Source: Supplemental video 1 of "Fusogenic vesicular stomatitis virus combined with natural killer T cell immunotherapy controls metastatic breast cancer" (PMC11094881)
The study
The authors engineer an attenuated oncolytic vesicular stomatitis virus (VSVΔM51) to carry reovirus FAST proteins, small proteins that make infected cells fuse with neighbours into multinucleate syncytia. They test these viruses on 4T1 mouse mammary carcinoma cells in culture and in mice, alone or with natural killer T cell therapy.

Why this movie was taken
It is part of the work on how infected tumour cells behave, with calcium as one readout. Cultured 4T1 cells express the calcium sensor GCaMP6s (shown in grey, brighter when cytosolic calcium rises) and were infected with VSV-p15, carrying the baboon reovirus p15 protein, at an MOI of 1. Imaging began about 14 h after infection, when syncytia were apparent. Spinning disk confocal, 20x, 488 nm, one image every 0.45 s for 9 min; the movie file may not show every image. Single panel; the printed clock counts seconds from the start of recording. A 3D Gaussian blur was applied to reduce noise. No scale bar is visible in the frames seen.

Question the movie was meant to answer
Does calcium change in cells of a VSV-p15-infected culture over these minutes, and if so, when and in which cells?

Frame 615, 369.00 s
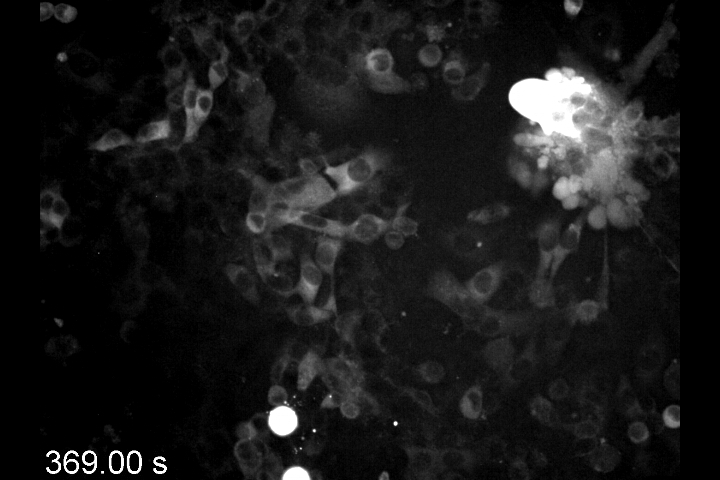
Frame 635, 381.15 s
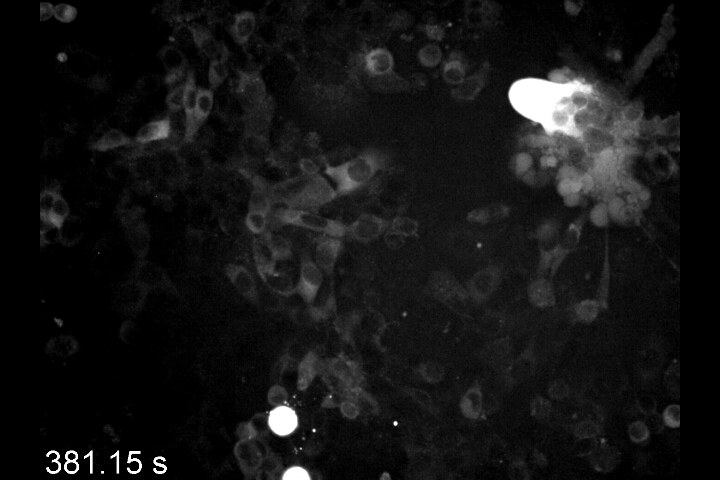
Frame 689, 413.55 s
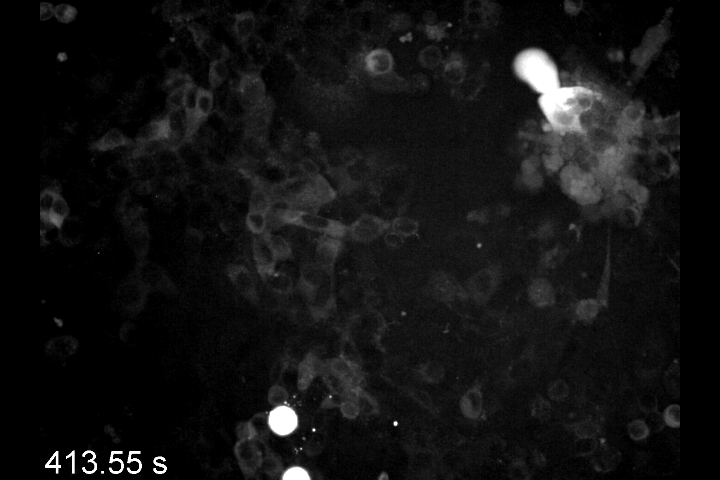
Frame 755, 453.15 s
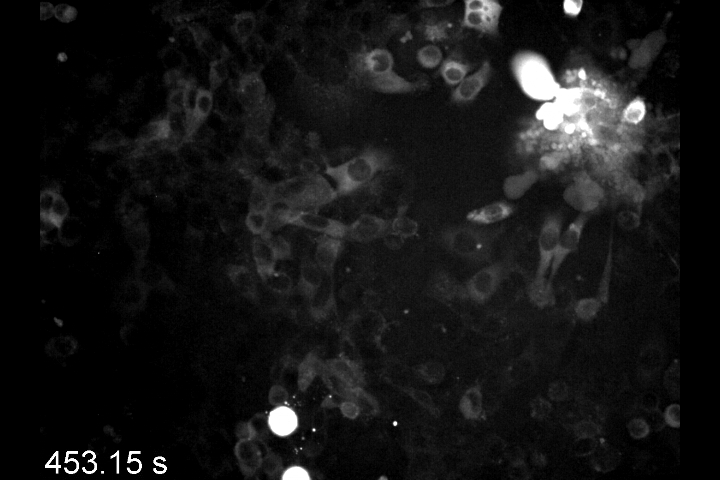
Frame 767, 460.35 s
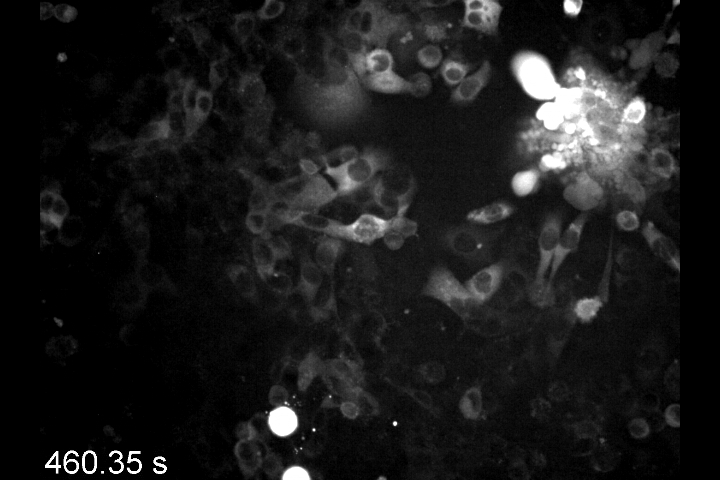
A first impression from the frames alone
A steep calcium boundary persists inside what should be one shared cytoplasm. Seen: from about 369 s the lobe and balloon stay at or near saturation while the middle body dims. The same sharply bounded bright patch returns after the second wave and lasts to 539.55 s. Established: freely diffusing calcium without continuing entry should spread and be cleared. Inference: either entry persists in the lobe against strong pumping elsewhere, or a new barrier (resealed membrane, dense cortex or packed nuclei) has divided the syncytium. A failing syncytium that walls off a damaged part would be unexpected. Saturation and local sensor thickness could exaggerate the step.

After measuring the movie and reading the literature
One corner of a dying syncytium stays calcium-loaded
In one giant virus-fused tumour cell, one lobe stays bright with calcium while the rest clears, but the border moves and a second calcium wave passes it, so local calcium supply beside working clearance is likelier than a new internal wall, though no test of the wall itself can be run.

A giant fused tumour cell contracts and fills with calcium. The first reader saw its upper lobe and balloon stay bright while the body cleared, and asked whether the cell had divided itself. The deciding tests, a diffusible tracer, a membrane marker and a calcium-insensitive colour, do not exist for this movie. It is also one cell.

The contrast is real. In a part of the lobe whose mean is not clipped, grey level is 138 against 73 in the mid-body at 400 s, and 228 against 56 at 539 s. The order was reversed at 290 s, so thickness is unlikely to be the whole cause.

The description needs correcting. Clipped pixels fall about sevenfold between frames 601 and 673, then recover. The border moves on 5 of 5 overlapping lines. The lobe re-brightens from about 425 s, some 20 s before the second wave, which spreads from it. Both waves, 2 of 2, began in this upper region. It looks like a source rather than a leftover.

The second wave passes the border on all five lines, without a clear hold-up there. That makes a complete wall before 450 s unlikely. But it is one wave, the lobe was already near saturation, and a separate cell lit up about 10 s earlier, so a signal outside the cell could have carried it.

The intact syncytium gives a comparison. In 2 of 2 saturating transients, at 144 and 154 s, calcium stayed local with no visible wall. The body's 11-15 s time constants after both waves show that clearance still works.

Some measurements go against plain diffusion. A free-diffusion model gives edges of 12-40 um. At 539 s four of five lines fall within 5-7 um, the fifth in 14 um, and one line at 446 s in 2 um. The shortest are probably bleb outlines seen in projection. The intact-cell edges are comparable, 5.5-10 um in the cleanest directions, but brief.

I therefore favour local supply, slow diffusion and clearance elsewhere, at about 60%. Supply is inferred, and entry cannot be told from store release. A seal formed after the second wave remains possible (12%).

Fig. 3B prints the field with the bright lobe, but the paper does not discuss it. Calcium confined to blebs is already known with the same sensor (PMC7817837). What is left is a larger, longer case in a dying syncytium, seen once.

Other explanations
1. New barrier (resealed membrane, dense cortex, packed nuclei): 12% for a full seal after wave 2; about 15% more for a partial narrowing that matters more than diffusion and clearance. For: 5-7 um edge on 4 of 5 lines and its near-constant place on most lines from 520 to 539 s. Against: moving edge on 5 of 5 lines and passage of the one wave tested. Limit: a signal outside the cell could have carried that wave; a separate cell at (635,110) brightened at 438-442 s, about 10 s earlier. A seal made after 485 s is untested.
2. Thickness, overlapping blebs, sensor amount or saturation as the sole cause: about 5%; as a contributor to edge steepness, likely. Against sole cause: the lobe position was dimmer than mid-body at 290 s (49 against 67) and brighter at 539 s (254 against 56); the lower-bleb ROI rose to 194 and fell to about 55 with the body. ROIs are fixed while the cell moves and there is no second marker.
3. Sensor lost from the body: about 5%. Against: it rises again 65 to 154 in wave 2. The lower second peak (154 against 214) allows some loss.
4. Lobe is another cell: about 3%. Against: it arises from the contracted syncytium.
The balloon, on a narrow neck from about 413 s, may be partly isolated; the neck is clipped, so this cannot be tested.

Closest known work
Nearest, opened in part: PMC7817837. GCaMP6s in DLD1 cells is higher in expanding blebs than in the rest of the cytoplasm, with STIM-Orai1 entry. Same: calcium confined to bleb-bearing cytoplasm continuous with the cell body. Differs: small cyclic blebs in ordinary cells. Left as new: a nucleus-containing lobe of a dying viral syncytium, lasting tens of seconds and starting the second wave, seen once.
PMC13083957 (opened in part): same group, calcium and proteins compartmentalised in expanding blebs; same differences.
Not opened, search excerpts only: PMC4335178 and PMC6045568, slow buffered calcium diffusion and microdomains in neurons; PMC10790754 and PMC11740935, intercellular calcium waves from rotavirus-infected cells, relevant to the waves but not to the internal step.

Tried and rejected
Repeated frames: none. Saturation as sole cause: rejected with a lobe ROI whose mean is not clipped. Fixed wall from 369 s: not supported; the edge moved and wave 2 passed on 5 of 5 overlapping lines. Rounding as sole cause: lower blebs dimmed with the body. Sensor loss as sole cause: body responded again. One-dimensional free-diffusion model: predicts a wider edge than most lines show, so it counts against plain diffusion and is not used as support. One-line edge width: replaced by five lines, which showed it varies from 5 to 14 um at 539 s. Automatic count of early local events: mixes neighbours and edge motion, so only the two saturating events are counted. Balloon neck: clipped, untestable. Neighbours at (493,200) and (577,250): changes too small to time.

